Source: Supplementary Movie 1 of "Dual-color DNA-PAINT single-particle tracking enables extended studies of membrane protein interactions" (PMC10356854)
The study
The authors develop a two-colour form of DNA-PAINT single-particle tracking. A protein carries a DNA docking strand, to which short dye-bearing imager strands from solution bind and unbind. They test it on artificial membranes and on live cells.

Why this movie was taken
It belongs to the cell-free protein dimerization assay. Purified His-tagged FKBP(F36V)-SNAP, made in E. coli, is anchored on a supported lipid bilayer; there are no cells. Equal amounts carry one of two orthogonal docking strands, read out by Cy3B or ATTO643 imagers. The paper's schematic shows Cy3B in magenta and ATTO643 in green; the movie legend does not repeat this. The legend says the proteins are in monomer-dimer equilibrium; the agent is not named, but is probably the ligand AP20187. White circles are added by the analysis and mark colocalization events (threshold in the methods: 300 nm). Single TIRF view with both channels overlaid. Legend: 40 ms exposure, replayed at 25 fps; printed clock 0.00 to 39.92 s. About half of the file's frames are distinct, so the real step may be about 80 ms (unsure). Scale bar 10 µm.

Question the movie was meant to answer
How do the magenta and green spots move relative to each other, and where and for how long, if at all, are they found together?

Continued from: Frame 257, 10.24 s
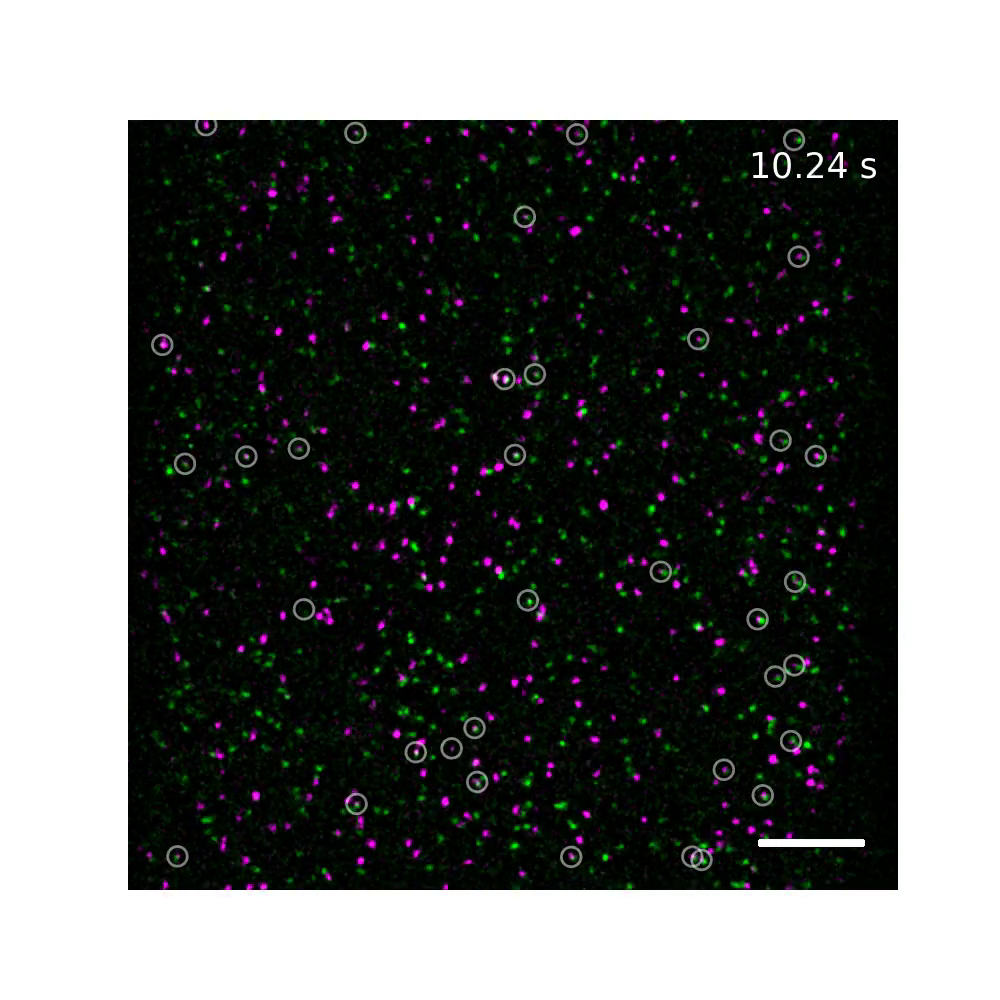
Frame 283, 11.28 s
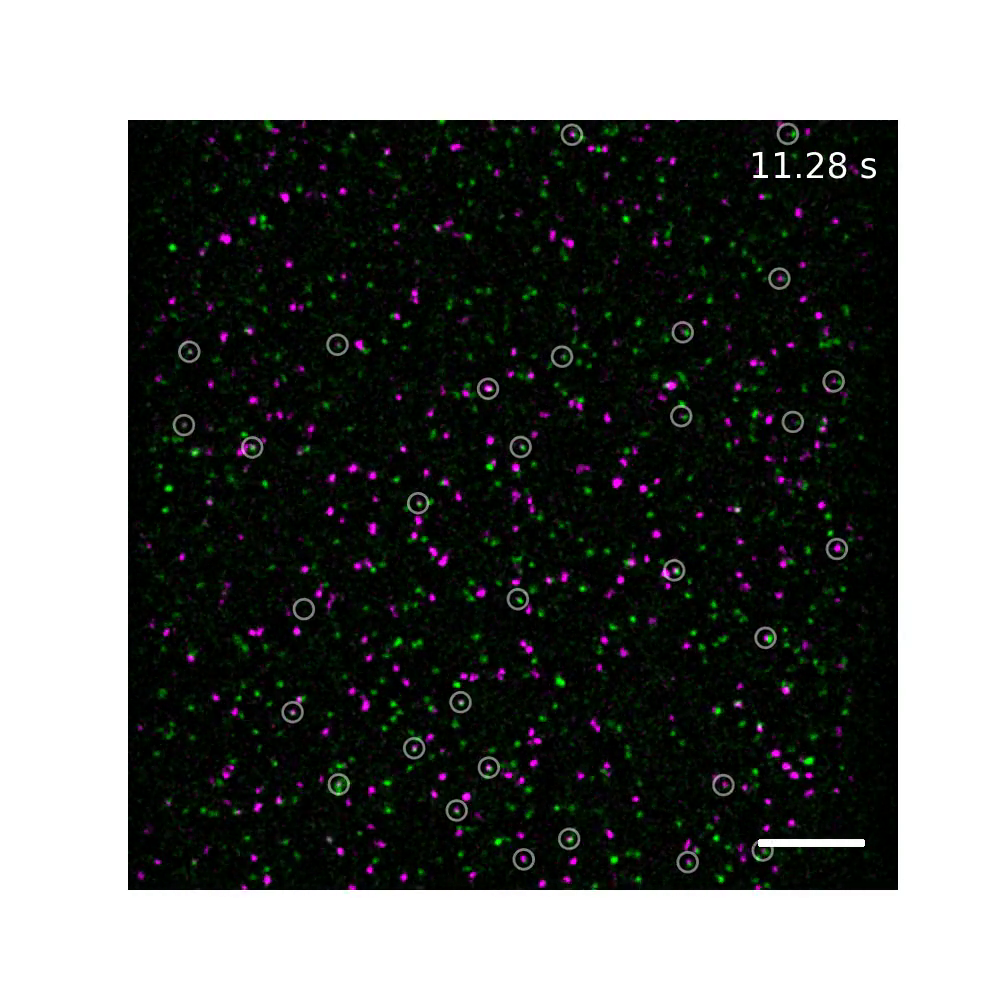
Two neighbouring Cy3B/ATTO643 associations near the centre now part while each stays together, as expected for separate mobile dimers. They lie about 3 µm apart at 10.24 s and about 7.5 µm apart at 11.28 s, and both are circled at every sampled moment. Most of the gap comes from the right-hand pair, which moves steadily about 3 µm up and away; independent proteins would be unlikely to share that path. The likely central pair stays within about 2 µm, probably extending its association past 11 s. Another pair on the right drifts about 2 µm, always circled, which also favours a mobile dimer.

The two lower-right pairs that met earlier lose both circles by 10.40 s; unbinding, imager loss and missed detection all fit. A pair in the middle of the field blinks out twice but returns within about 1 µm, favouring interrupted detection. Circles dip from about 35 to the mid-twenties, then recover to about 31, again without a trend.

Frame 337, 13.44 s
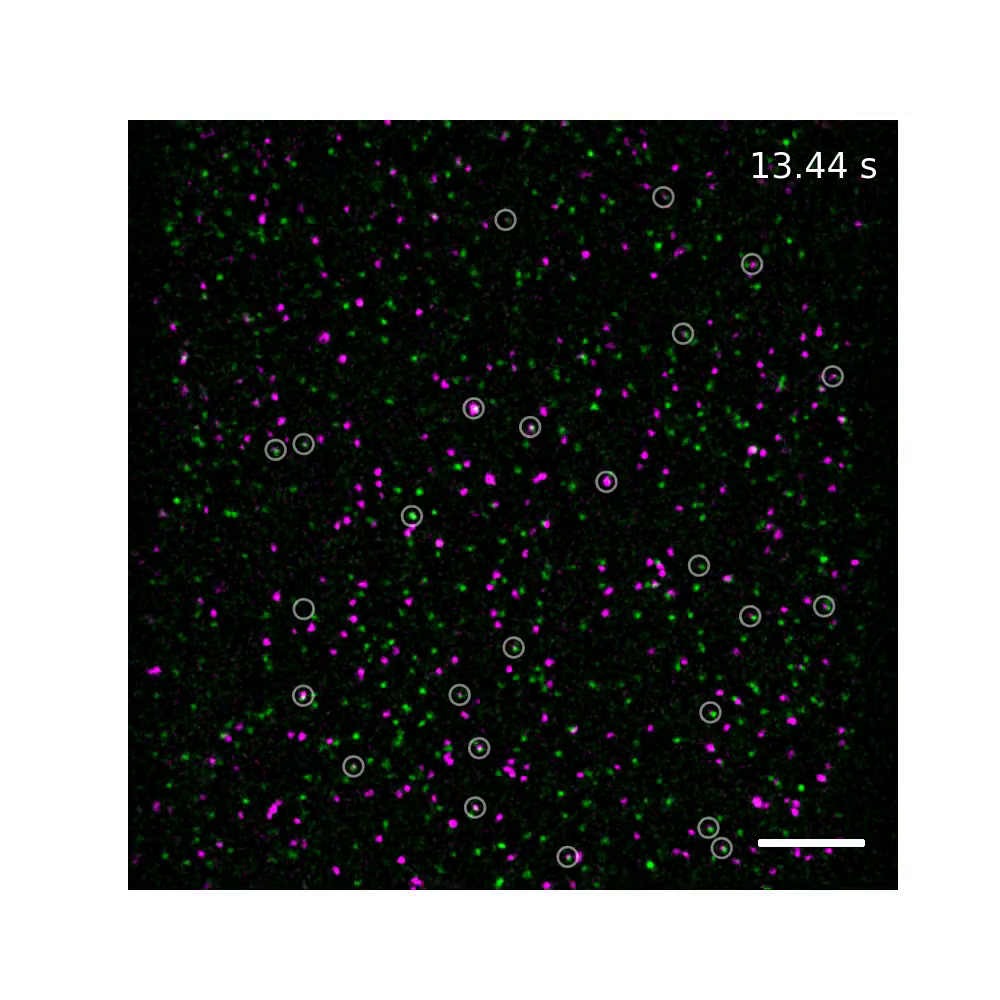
The longest-lived Cy3B/ATTO643 associations persist as the proteins around them reshuffle, as expected if a minority are bound dimers. The likely central pair is circled at every sampled moment and ends about 2 µm away, probably extending its association past 13 s. Such durable dual labelling suggests that imagers stay bound for long periods or are replaced quickly. Two lower pairs, each overlapping clearly, are also always marked and move about 2 µm, which favours mobile dimers over trapped labels. The pair on the far right stays within about 1.5 µm, so slow diffusion or local trapping remains possible.

The pair that moved away from the central one is now marked only intermittently, unlike its steady path before; label loss and repeated encounters both fit. Right of centre, several Cy3B-labelled proteins crowd into one bright circled spot at 13.12 s, then resolve into neighbours by 13.44 s, more like a crossing than an oligomer.

Circles fall from 31 to about 21, recover to the high twenties and end at 25, while some bright overlaps go unmarked, so net dissociation is not shown.

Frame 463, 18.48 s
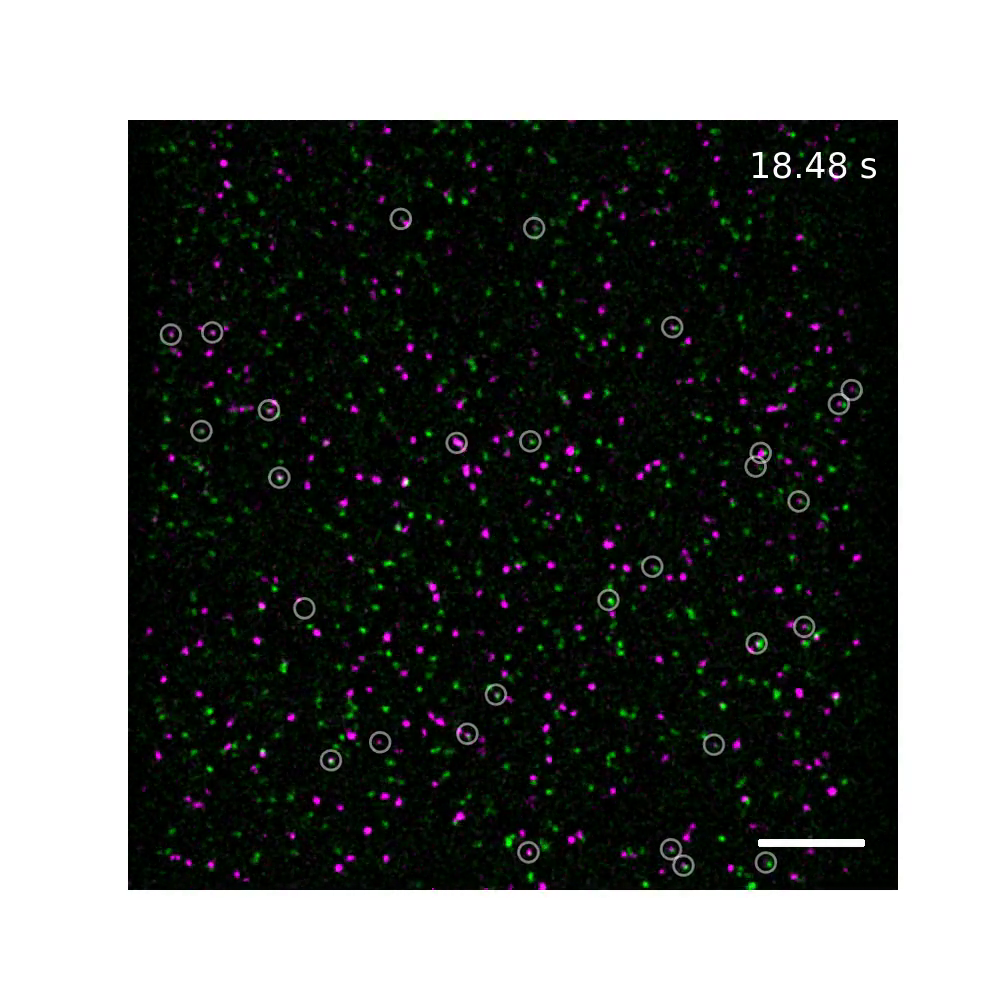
The bilayer keeps a small set of long-lived Cy3B/ATTO643 associations while the surrounding proteins reshuffle. The central pair is circled in every 80 ms step of these 5 s while it roams about 3.5 µm, so a swap of partners is unlikely and a bound, mobile dimer is the best reading. A second pair nearby is less secure. It loses its circle for about 0.5 s after 15.44 s and again for shorter spells, and the next circle appears among several ATTO643-labelled proteins about 1 µm away, so the later pair could be the same dimer or a new partnership. The spacing between the two widens from about 5 to 10 µm before narrowing to 7 µm, as for independent wanderers.

In the lower centre, two pairs approach to about 2.5 µm at 16.80 s and part to about 6 µm by 17.60 s. One then loses its circle, though a bright Cy3B spot remains within about 1 µm; loss of the ATTO643 imager or dissociation would fit. Another clearly overlapping pair farther left drifts about 3 µm and blinks out at 17.60 s, but is marked again one step later, so that gap was missed detection.

The nearly signal-free circle stays fixed throughout, so persistence without movement is not evidence of binding. Circles swing between about 19 and 36, and one bright overlap left of centre is unmarked at 18.48 s, so no net change in dimerization is shown.

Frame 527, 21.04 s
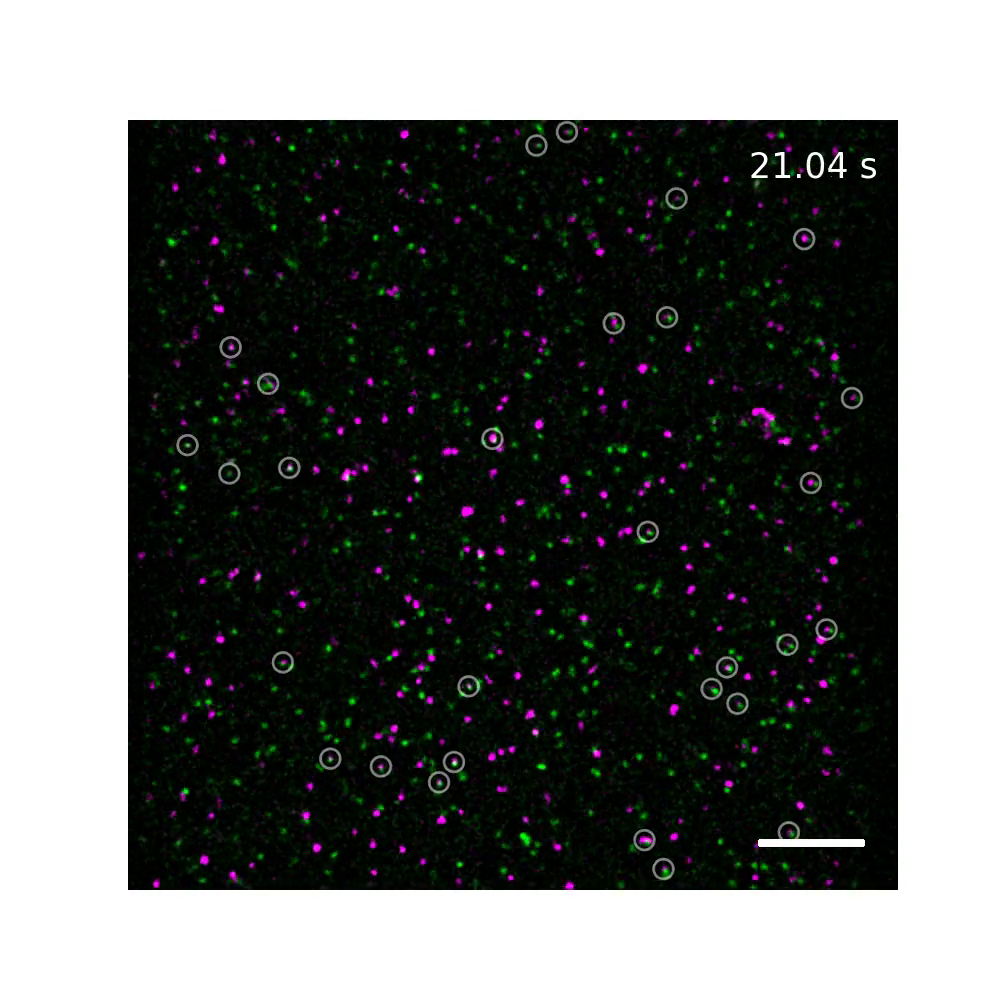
The membrane keeps a few durable Cy3B/ATTO643 associations among proteins that mostly reshuffle. The central pair misses its circle in only one 80 ms step and drifts about 3.5 µm, extending its association past 21 s. A lower-centre pair is marked in every step over about 3 µm, which favours a second mobile dimer. The central pair's neighbour, steadier before, is now marked only intermittently; missed detection, imager turnover and dissociation all fit.

Near the lower edge, two pairs close to about 1.4 µm, share one circle at 19.76 s, then lie about 4 µm apart by 20.16 s, fitting a crossing, though partners could have swapped. The fixed, nearly signal-free circle drops out for single steps at 20.64 and 21.04 s and is back at the same point in between, so the detection flickers while the site itself stays put, unlike a mobile dimer.

At right, several Cy3B-labelled proteins that were separate until about 20.6 s crowd into an irregular patch about 3 µm across by 21.04 s, with little visible ATTO643. Assembly from moving spots within about half a second looks more like chance crowding than debris or an oligomer. Circles range from about 19 to 33, without evidence of net dimerization.

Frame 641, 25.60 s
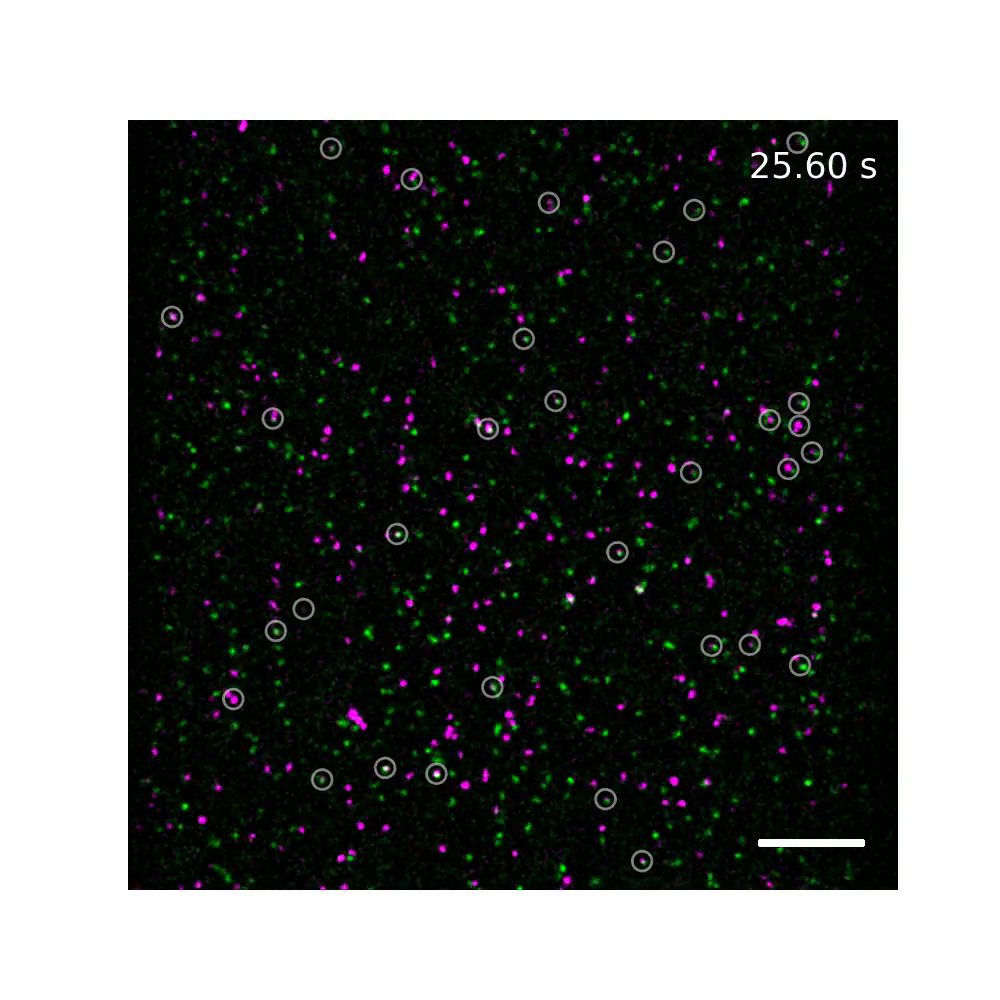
The membrane retains a few durable Cy3B/ATTO643 associations while most surrounding proteins reshuffle. The central pair misses its circle in only one 80 ms step yet roams within about 3.5 µm, extending its association past 25 s. The lower-centre pair misses one circle at 24.08 s but returns within about 0.5 µm at 24.80 s, so missed detection or imager exchange is likelier than dissociation and rebinding.

Near the lower edge, two pairs start about 2.5 µm apart, share one circle at 24.08 s, lie about 1 µm apart at 24.80 s, and leave one by 25.60 s. One of them is marked in every step throughout, so at least that association survives the encounter; label loss and partner mix-up both remain possible for the other.

The Cy3B patch at right has broken up into separately moving spots by about 21.3 s, which points to brief crowding of diffusing proteins, not an aggregate. Five circles crowd this region at 25.60 s, some probably from chance proximity.

Circles fall to about 16, the lowest so far, then rebound to about 28 within 0.7 s. Such a quick recovery suggests fluctuating encounters and detection, not lasting dissociation; two bright central overlaps remain unmarked at 25.60 s.

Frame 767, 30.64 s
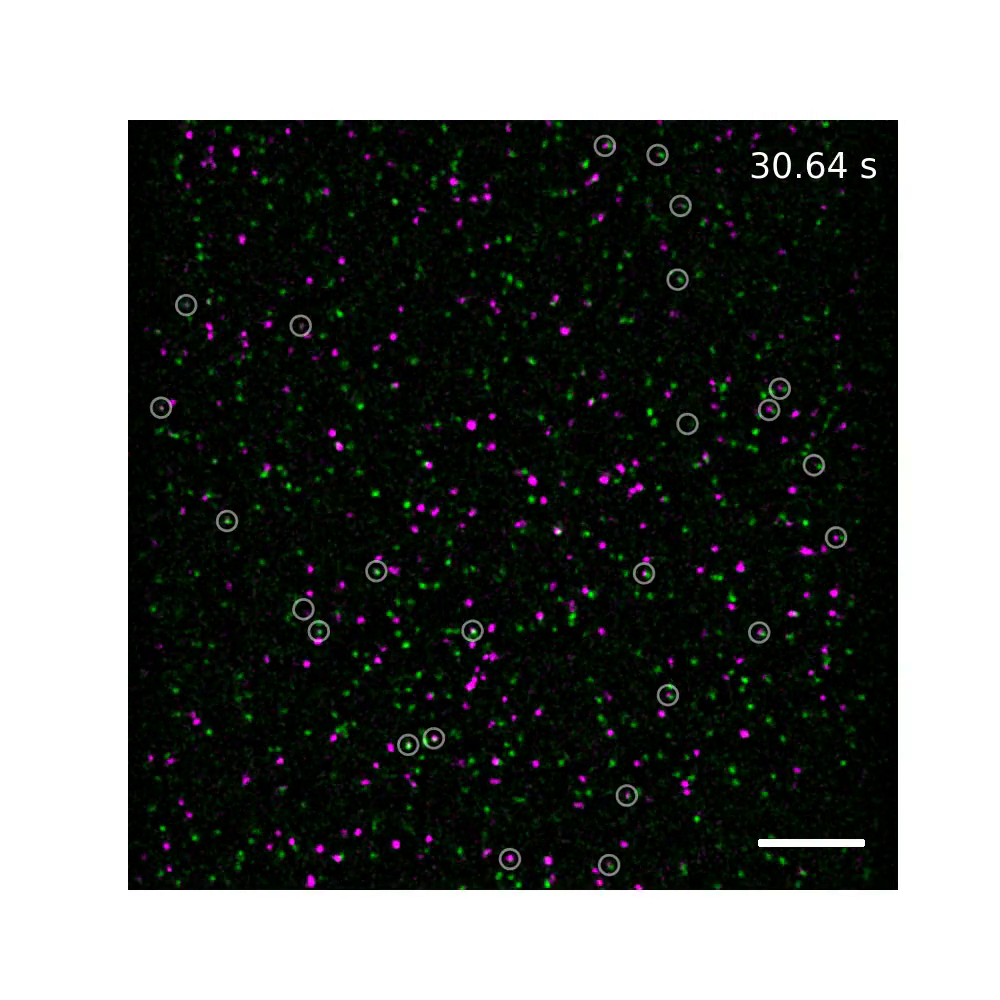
The longest-followed Cy3B/ATTO643 association ends here, at least as a detectable pair. The bright pair just above centre keeps its circle almost without a break to 27.28 s. Within about 0.3 s its ATTO643 signal falls to near background, while the bright Cy3B-labelled protein diffuses on. A separate ATTO643 spot lies within about 1 µm just afterwards, so dissociation is possible, but imager loss would look the same. Later overlaps and circles on this Cy3B spot, up to 29.84 s, last no more than about 0.2 s each, like chance crossings.

The lower-centre pair moves about 5.5 µm toward the centre. Its circle drops out for about 0.4 s near 30 s, but the labels still overlap then, so this was missed detection. Two independently diffusing proteins would be unlikely to share that path, so this favours a mobile dimer.

Near the lower edge, two pairs separate to 2.5 µm, close to 1 µm, share one circle from 29.76 to 29.92 s, then lie 2.5 µm apart again. One is circled in nearly every step from 25.68 s. They fit dimers meeting without lasting merger, though partners could swap when closest.

The nearly signal-free circle left of centre stays at its earlier point, so it marks the same fixed site. Circles range from about 18 to 31, without showing net dimerization.

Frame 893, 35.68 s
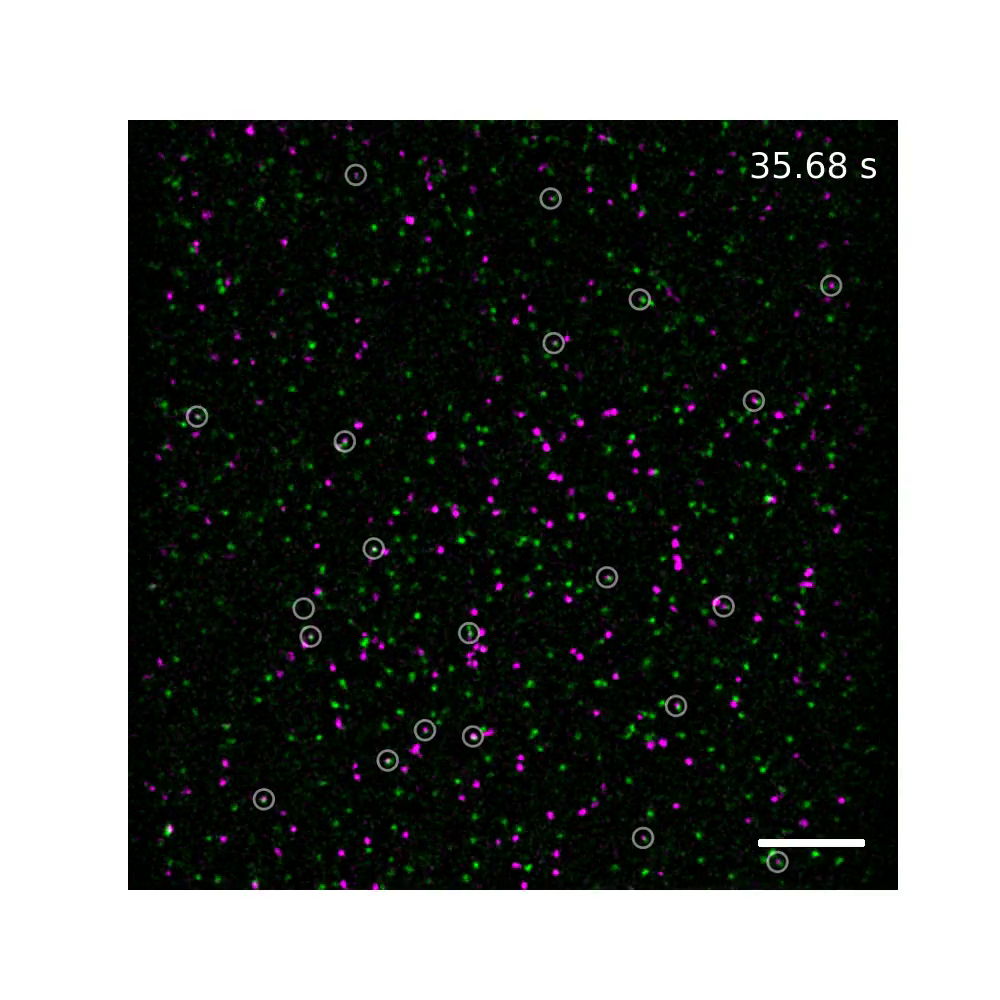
Several Cy3B/ATTO643 associations stay mobile and intact while the proteins around them reshuffle, as expected for a minority of bound dimers. Near the lower edge, the right-hand of the two neighbouring pairs is circled in every 80 ms step and moves about 4 µm away, while its partner, if followed correctly, separates from it to about 7 µm by 33.12 s. This supports two dimers that met without merging. Right of centre, one pair drifts about 3.5 µm. It loses its circle for about 0.4 s near 32.5 s, but both labels remain visible close together, so that gap need not mean dissociation.

The lower-centre pair misses its circle at 31.52 s but returns about 1 µm away, favouring missed detection or imager exchange over dissociation. No steadily marked pair reappears near the centre, where the longest-followed association lost its ATTO643 signal.

Two pairs toward the right stay 1–2.5 µm apart, then lose their circles by 35.68 s; unbinding, imager loss and missed detection all fit. The nearly signal-free circle remains fixed. Circles range from about 17 to 32 and clear overlaps go unmarked, so net dissociation is not shown.

